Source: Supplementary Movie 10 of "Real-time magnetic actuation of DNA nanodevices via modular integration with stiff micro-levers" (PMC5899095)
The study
The authors build nanoscale devices from folded DNA, extend them with stiff micrometre-long DNA lever arms, attach 1 µm superparamagnetic beads, and test how the assemblies respond to externally applied magnetic fields. There are no cells; everything is in buffer in a flow channel on a coated glass coverslip.

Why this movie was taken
It belongs to the tests of the hinge assembly. Two stiff DNA arms are joined along one edge by flexible single-stranded DNA, and each is lengthened by a micro-lever. The bottom arm is fixed to the coverslip by biotin-streptavidin; the top arm is mobile and carries a magnetic bead towards its free end. Any opening or closing is designed to be parallel to the coverslip. An in-plane magnetic field is applied by electromagnets; its strength and timing are not stated for this movie. Single-panel TIRF fluorescence, shown in green; the paper describes Alexa 488 labelling of the DNA structures. Scale bar 1 µm. Frame interval not stated, no clock printed.

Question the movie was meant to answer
How do the bead-carrying arm and the angle between the two arms behave over time while the field is applied?

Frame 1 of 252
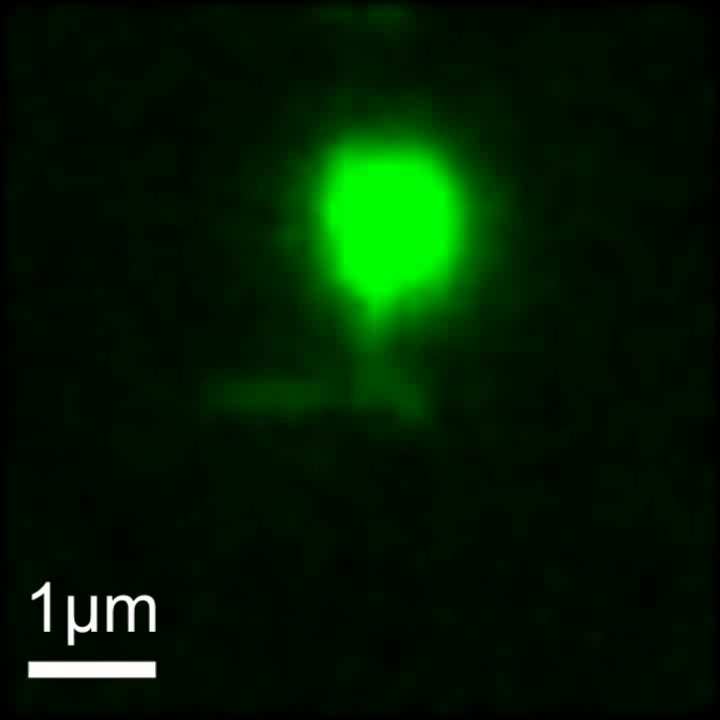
This is a hinge made of folded DNA. Two stiff arms, each lengthened by a micro-lever, are joined along one edge by flexible single-stranded DNA that should bend with little resistance. Biotin-streptavidin holds one arm to the coverslip, while the other should swing parallel to the glass. An in-plane field can act on the superparamagnetic bead, whose slight magnetic anisotropy probably makes its preferred axis follow the field direction; the bead would then carry the lever round with it. The stiff lever turns a joint too small to see into a micrometre-scale swing. The test is whether the hinge angle follows the field, or whether the arm jams, wanders thermally or detaches.

At the start the hinge stands open at roughly a right angle. The bead, very bright probably because many labelled DNA structures coat it, sits about 1.4 µm from the joint at the end of a faint mobile arm. The second faint arm runs sideways from the joint and is presumably the anchored one, although only its staying still will prove that. Dim signal extends slightly beyond the joint on the far side, perhaps a short overhang of DNA or an extra bound structure. One frame cannot show whether the field is holding this angle or the arm is resting there.

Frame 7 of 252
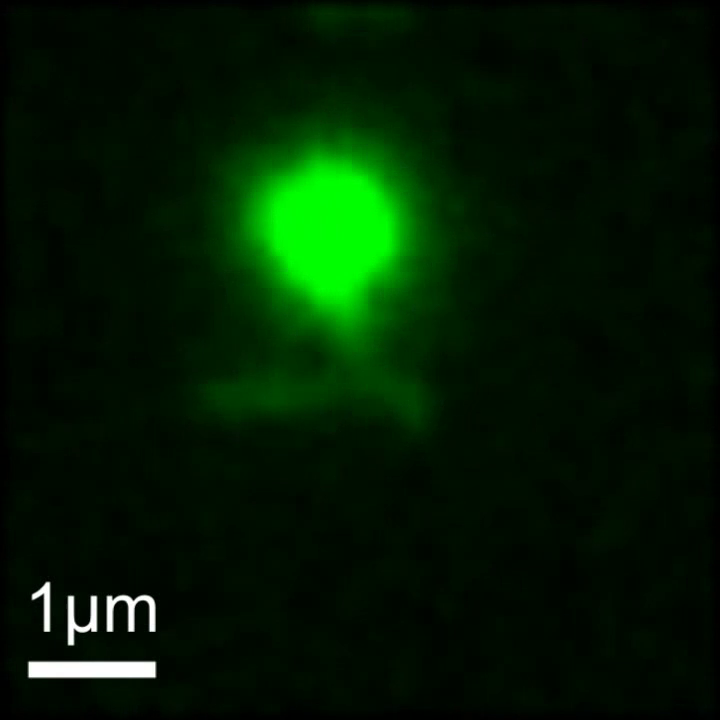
The hinge has begun to close. Its bead-carrying arm swings toward the other arm, narrowing the angle from about a right angle to roughly 70-80°, and the bead travels nearly half a micrometre along an arc at almost constant distance from the joint. The visible arm tilts with it, as expected if bead and lever turn together about the flexible joint rather than the bead slipping along the lever or coming loose. The sideways arm holds its position and direction, which supports its being the anchored one.

The arm is almost still at first, then turns a few degrees in each new image without reversal; the only other apparent pause is a repeated image. That one-way progress favours the bead being turned by a rotating field, but without the field's timing, a short run of thermal diffusion in so soft a joint remains possible. The faint extension beyond the joint does not obviously swing the opposite way, so it is probably surface-bound DNA rather than a rigid tail of the mobile arm.

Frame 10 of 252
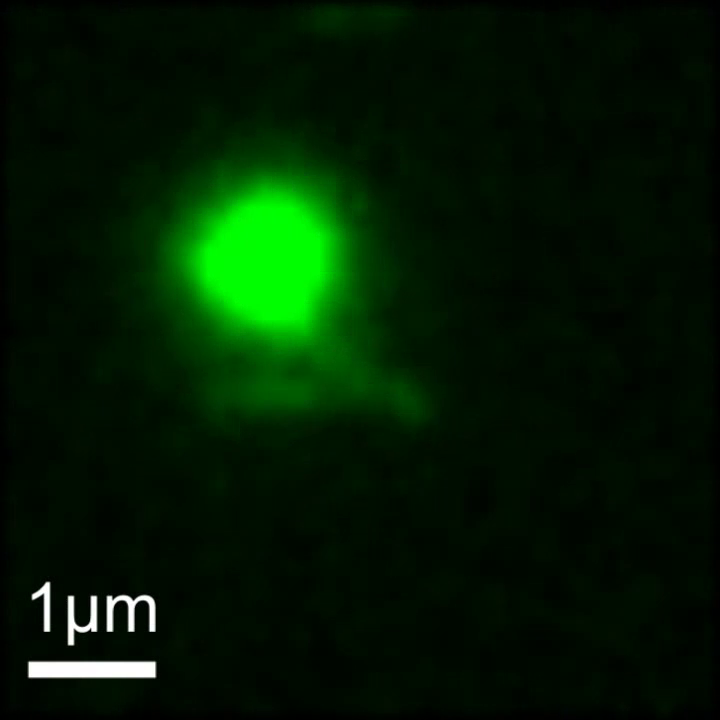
The hinge keeps closing, and faster. The mobile arm turns from roughly 70° to just under 50° from the anchored arm, hesitating at first and then making two large steps of about 10° or more each. The bead moves about 0.6 µm but stays near 1.25 µm from the joint, so lever and bead still pivot together and the single-stranded DNA joint bends without visible resistance. The anchored arm keeps its place and direction, so the turn is internal to the hinge and not a rotation of the whole assembly.

Continued one-way progress makes a turning field the likelier driver, though a thermal run is still not excluded. The pause followed by a quick swing could reflect brief surface sticking or a stepped field; the movie cannot separate these.

The short extension beyond the joint has not turned while the arm has swung into line with it, which strengthens the view that it is fixed to the surface.

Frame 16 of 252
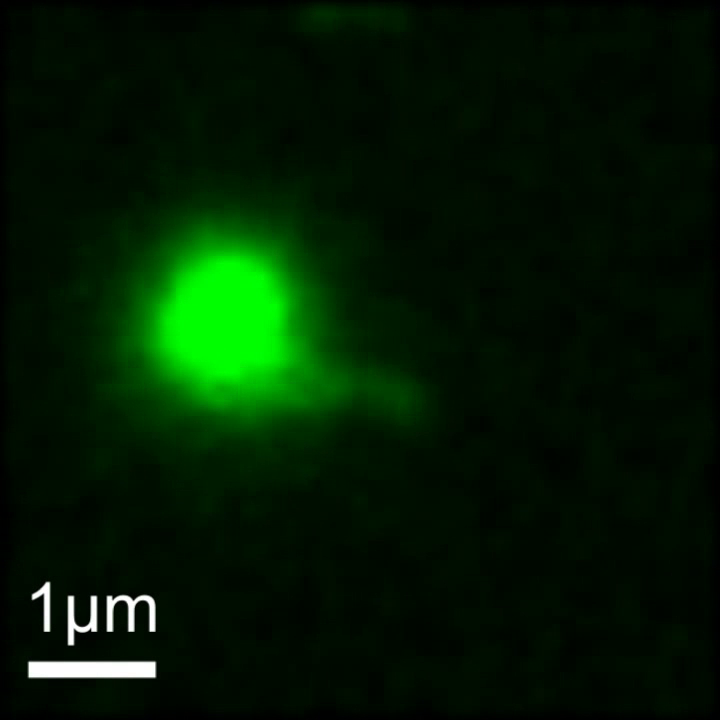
The hinge pauses very briefly and then closes again, roughly halving its angle from about 50° to about 25°. The bead and lever are still for one image-to-image step (the next unmoving image is a repeat of the one before it), then make a small step and swing toward the anchored arm in steps that grow to nearly 10°. The bead travels about 0.6 µm in all, without reversal, and stays about 1.25 µm from the joint.

So short a pause is too little to show that anything was holding the arm. The steady one-way swing that follows says more: it fits a sustained torque on the bead, probably from the field, although a favourable thermal run is still possible.

The bead's flank now reaches the anchored arm, and its glow hides much of that arm, so apparent brightening there is not added DNA. With a bead about 0.5 µm in radius, further closing may require it to ride over the thin arm. The extension beyond the joint keeps roughly its old direction although the mobile arm has turned past it, again suggesting it is surface-bound.

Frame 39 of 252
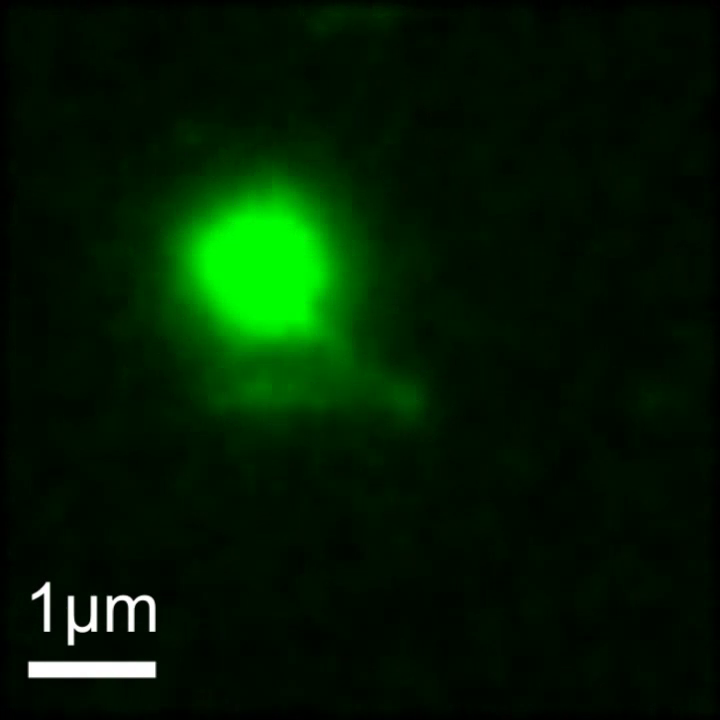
The hinge stops closing, dwells, and then reopens. For most of the interval the mobile arm stays about 20° from the anchored arm, wavering by only about 2°. It then swings back to nearly 50° within the last few frames, with the bead still about 1.25 µm from the joint. Bead and lever therefore remained coupled, and the flexible joint bends both ways.

So quiet a dwell on a soft joint means something was holding the arm. The angle is close to that at which a bead of 0.5 µm radius would meet the anchored arm at its widest (about 24° here), so the bead may have limited closure. That contact is not an absolute stop for the design: in the authors' recording of another hinge, the bead closes right over the anchored arm. A field held in that direction would look the same. Whatever held it was not permanent sticking. As the bead withdraws, the anchored arm reappears in place, apparently intact.

This reversal weakens my earlier case for a field turning steadily one way. In other recordings of these hinges, an in-plane field swings the arm closed and open again, so a field turned back is the likely cause here, though its direction is not shown.

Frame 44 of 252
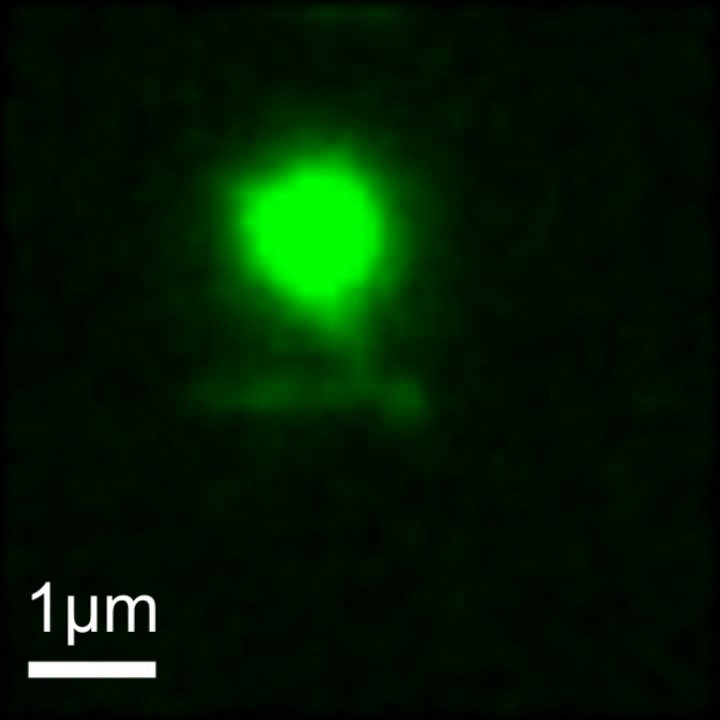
The hinge keeps reopening, from about 45-50° to roughly 70°, nearly back to its angle early in the closing swing. The arm creeps about 6° over two steps, makes one quick swing of about 13°, then moves a few degrees more. The bead travels about 0.5 µm but stays about 1.3 µm from the joint, and the lever steepens with it, so the coupling survives the reversal. The anchored arm keeps its line and emerges from the bead's glow looking intact.

The bead is now well clear of the anchored arm, so recoil from contact cannot explain this opening. A flexible single-stranded joint should store little spring force, which leaves a changing field torque or thermal drift; a sustained swing favours the field but does not prove it.

The arm slowed near this angle while closing too, but each slow stretch lasts only one or two real steps, so it is poor evidence for a sticky spot on the coverslip.

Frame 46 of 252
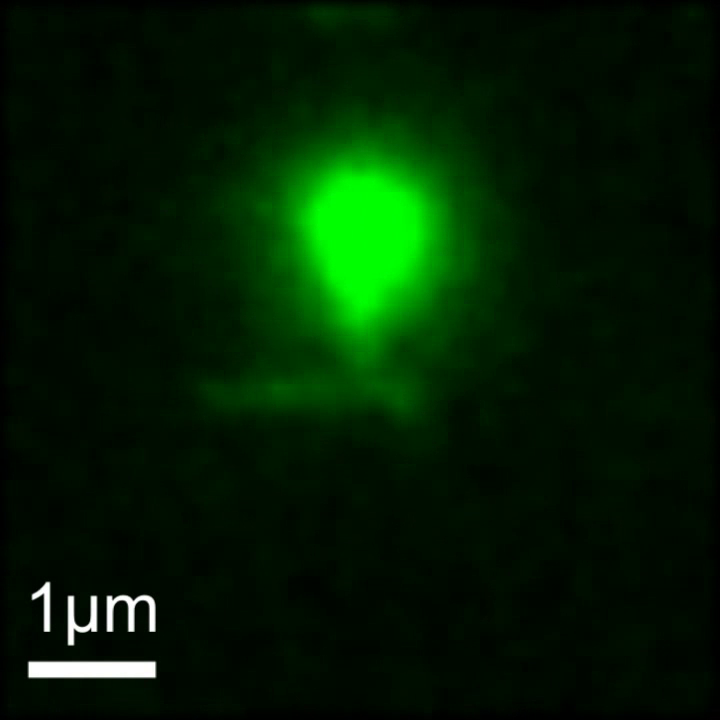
The hinge has reopened to about a right angle, close to where it started, which completes one closing and opening cycle. The mobile arm turns from roughly 70° to the mid-80s in one large step, then slows over the last few degrees to about 90°. The bead moves roughly 0.4 µm along its arc and stays about 1.3 µm from the joint. The anchored arm keeps its place, so neither the bead link nor the surface attachment visibly failed, and the single-stranded joint still turns freely.

This continued one-way opening, now well past where the bead could touch the anchored arm, favours a turning field over thermal drift. The slowing could mean the bead is nearing alignment with the field, but two steps are too few to tell.

The lever beside the bead looks brighter, possibly because it lies nearer the glass, where TIRF excitation is strongest, although bead glow could contribute. The short extension beyond the joint still has not swung with the arm, consistent with its being surface-bound.

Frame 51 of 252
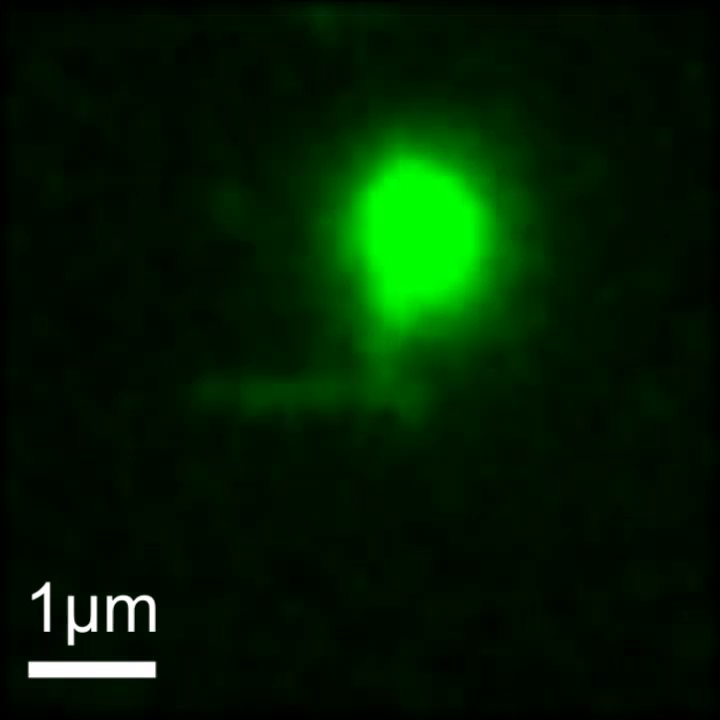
The hinge opens past a right angle, to roughly 105°, as the bead-carrying arm swings over to the side away from the anchored arm. The arm turns about 10° at once, then holds near that angle, perhaps slipping back a few degrees, and finally turns another 10° or so. The bead moves about 0.4 µm in all but stays about 1.3 µm from the joint, and the visible lever now leans the other way too, so bead and lever still turn together. The anchored arm holds its line.

My suggestion that the earlier slowing marked alignment with the field now looks weak, because the arm has gone on past that angle. The single-stranded joint shows no obvious stop at a right angle. Sustained opening fits a turning field, but the hesitation could be a stepped field, brief surface sticking or thermal jitter. The short extension beyond the joint remains in place, as expected for surface-bound DNA.

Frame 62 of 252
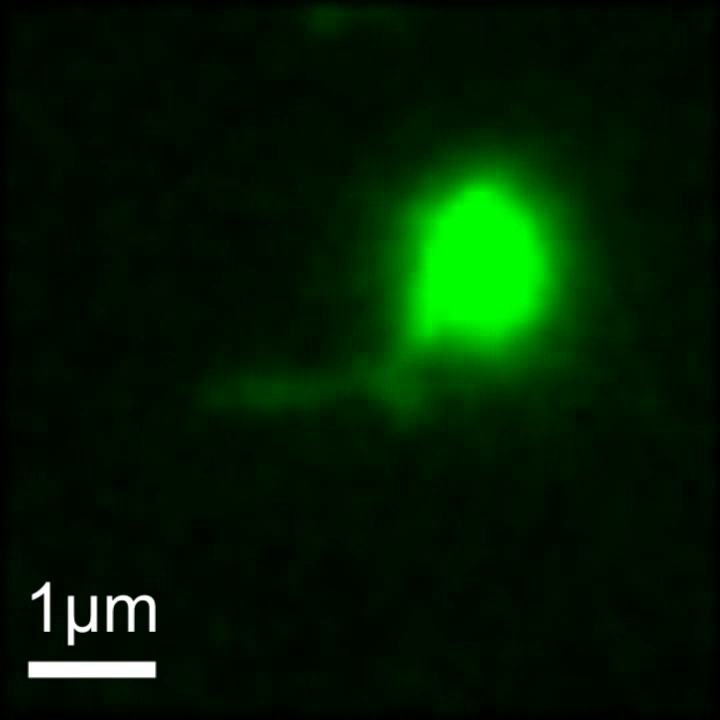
The hinge opens well beyond its starting angle, from roughly 105° to about 130°, in two swings separated by a dwell. The arm first turns about 10°, then wavers by a few degrees around 115° for most of the interval, ending slightly less open, before swinging some 15-20° in the last two frames. The bead ends about 0.55 µm from where it began but still about 1.3 µm from the joint, so bead and lever remain coupled and the single-stranded joint shows no stop up to 130°.

The wavering suggests a soft hold, with thermal jitter around a balance angle set by the field, rather than rigid sticking; a loose surface tether could look similar. The final swing could be a stepped field or release from such a tether.

The anchored arm keeps its outer line, although its joint end may lift slightly toward the bead, perhaps because that end is less firmly bound. The short extension stays put.

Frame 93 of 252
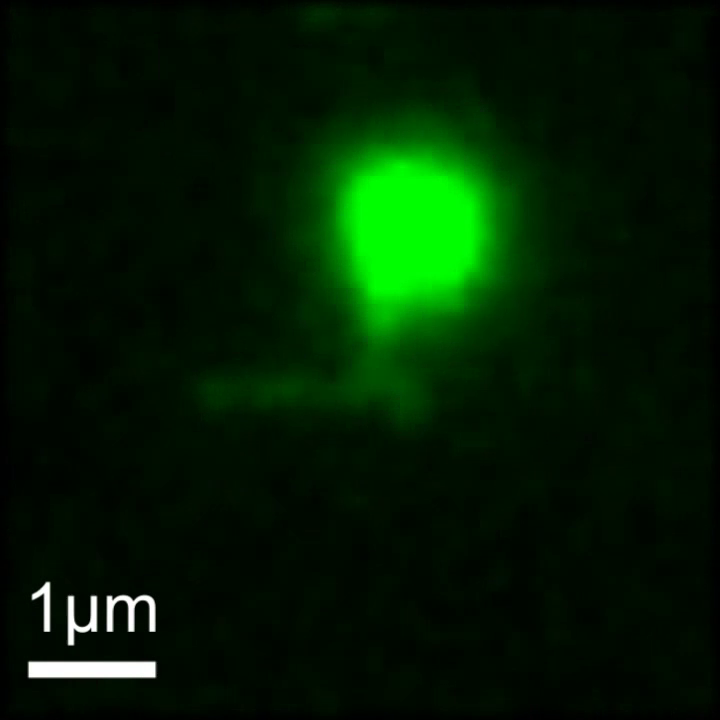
The hinge reaches the far end of its swing, holds there, and begins closing again. Its mobile arm stays at about 130° from the anchored arm for most of the interval, dips to just above 120° for several frames and recovers, then swings back to roughly 105° near the end. The bead ends about 0.6 µm from where it began but still nearly 1.3 µm from the joint, so lever and bead have survived a second reversal together.

The dip and recovery suggest a restoring torque, probably from the field, rather than firm sticking. The bead is far from the anchored arm here, so bead contact cannot explain this stop. A limit in the stretched joint is unlikely: in another recording of what appears to be this same hinge, with the field turned by hand, the arm opens beyond 150°. The arm is therefore being held short of its full range, most simply by a field kept in one direction. This hold lasts about half as long again as the closed one, so it does not point to a regular back-and-forth field.

The anchored arm now lies straight up to the joint, so the slight lift I suggested was temporary or only overlap with the lever.

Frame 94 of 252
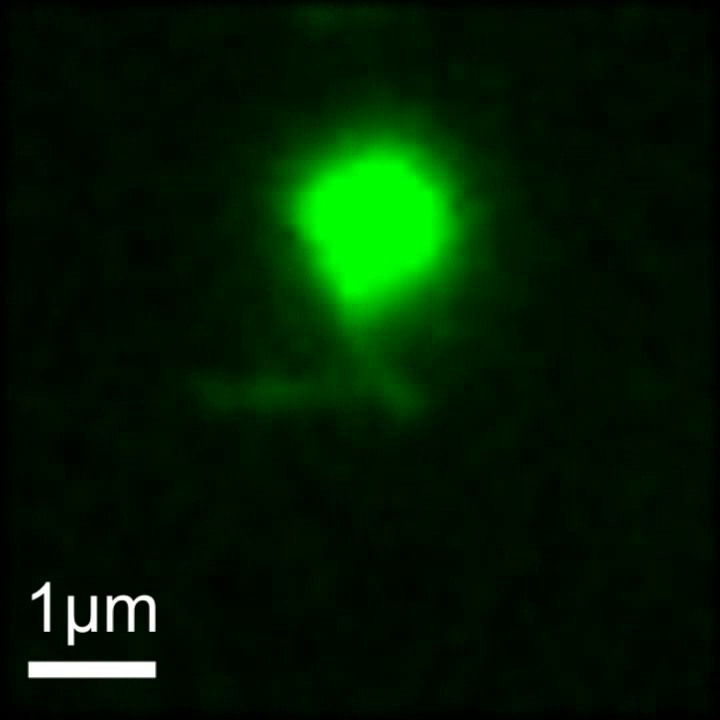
The hinge continues to close, its bead-carrying arm passing back through a right angle toward the anchored arm. By the bead's position it turns from just over 100° to about 90° in this single step, roughly 0.3 µm along the arc at about 1.3 µm from the joint. The visible lever tips further than the bead, from slightly past perpendicular to leaning clearly inward, so for this step lever and bead do not turn as one rigid piece. The anchored arm keeps its place.

A second swing in the same direction as the last fits a sustained, probably magnetic torque, but one step cannot rule out thermal motion.

The lever now emerges from the bead's flank nearer the anchored arm, not from its centre, so the bead sits to the lever's open side. My angles based on the bead may therefore overstate the true hinge opening by 10-20°. Whether this offset lasts or is only a momentary lag of the bead, one frame cannot tell.

Lever and short extension now look almost collinear, but the extension has hardly moved, so this is probably chance alignment with surface-bound DNA.

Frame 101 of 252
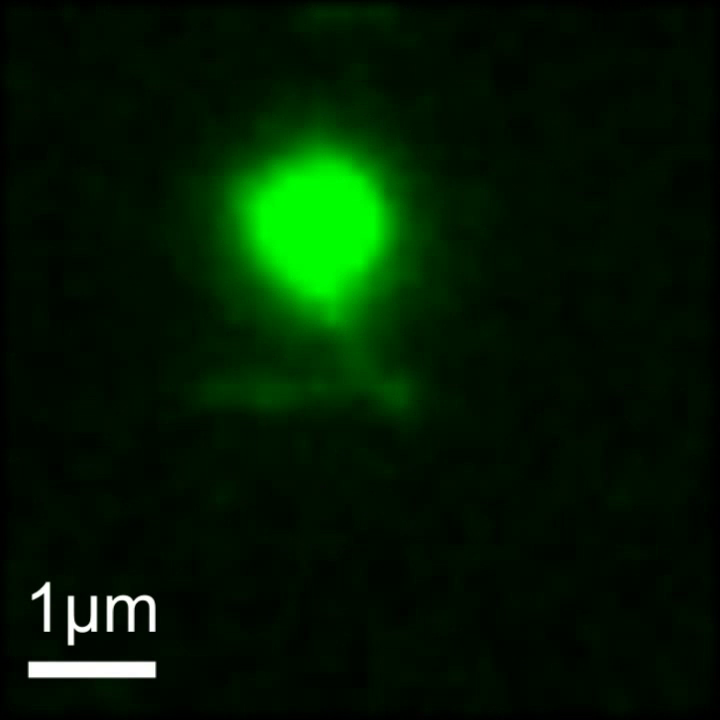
The hinge keeps closing but more slowly, as the bead-carrying arm turns toward the anchored arm. The bead moves about 0.45 µm along its arc at roughly 1.3-1.4 µm from the joint, so its bearing falls from about 90° to just over 70°. It takes one quick step, creeps a few degrees through most of the interval, then moves a little faster at the end. The anchored arm holds its line.

The extreme offset of the last frame was brief: in the first step the bead catches up with the lever, which had tipped inward ahead of it, so the bead rocks slightly on its linkage. From then on bead and lever close together, each by about 10-15°, with the lever leaning about 10° further inward than the bead's bearing. The coupling is therefore a little compliant but holds, and the bead's bearing still overstates the opening by about that amount.

The slow creep fits a weak or slowly turning torque on the bead opposed by drag or weak surface contact; thermal motion could look similar. The short extension stays essentially in place.

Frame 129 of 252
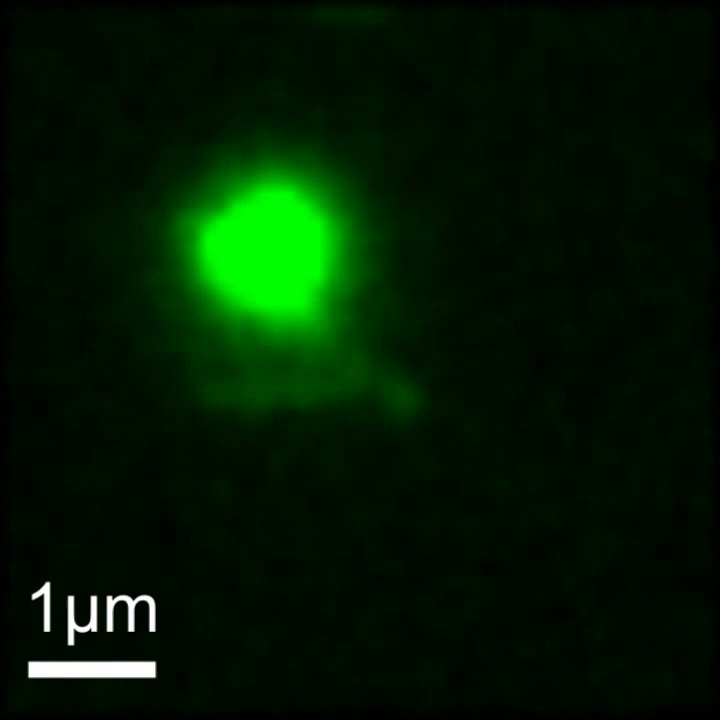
The hinge pauses at intermediate angles and then closes a little more. The bead's bearing first settles near 68° from the anchored arm and stays there for about ten frames, wavering by only 1-2°. It then drops to about 60° and holds again for more than ten frames, apart from one outward excursion of about 10° that is undone within a few images, before falling to about 55° at the end. The bead ends about 0.45 µm along its arc, still about 1.3 µm from the joint, and the lever stays inclined with it, so the two keep closing together.

The first hold is too quiet for an arm wandering freely on a soft joint, and the return after the excursion points to a restoring torque. Nothing touches the bead here, so a field kept near these directions, stepped once between them, is the simplest explanation; weak surface contact could also quiet the arm. The first closure covered this range in only a few frames, so the field cannot be running a simple regular cycle.

The anchored arm holds its line. The short extension's tip wavers slightly without a consistent counter-swing, so it is probably surface-bound rather than a rigid tail.

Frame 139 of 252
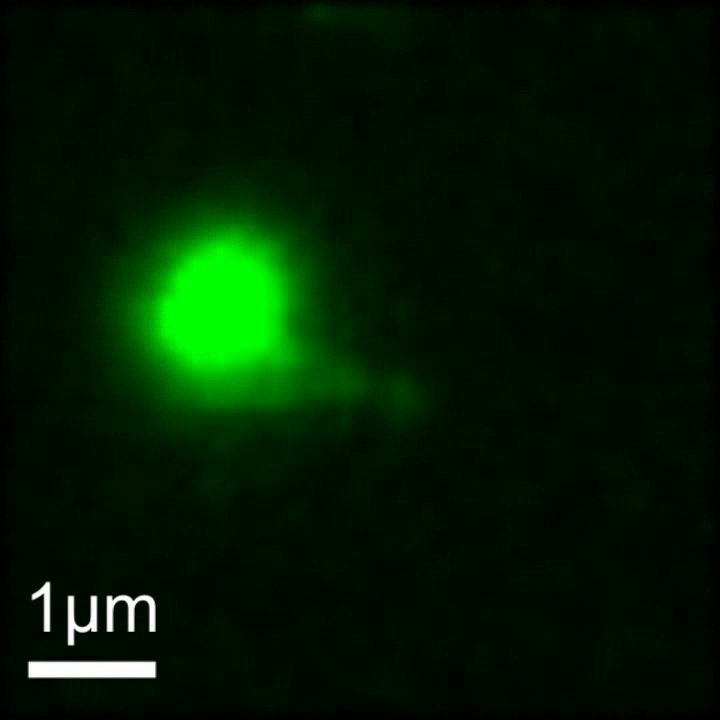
The hinge closes again, now more decisively, and has nearly returned to its earlier closed state. The bead-carrying arm turns from about 55° to just under 30° from the anchored arm. It moves about 5°, pauses near 50°, then makes two swings of roughly 10° with a brief hold between them and no clear slip back. The bead travels about 0.6 µm, still close to 1.3 µm from the joint. The visible lever flattens by a similar amount, so both have survived a second closure together.

Recovering speed after the slow, wavering drift suggests a stronger closing torque, probably because the field turned or strengthened. Release from a weak surface contact, or a favourable thermal run, could also explain it. The pause near 50° recalls earlier hesitations there, modestly supporting a sticky spot.

The anchored arm holds its line, and the bead is again close to the angle where it should meet that arm. The short extension's tip shifts by less than 0.1 µm, within its earlier wavering.

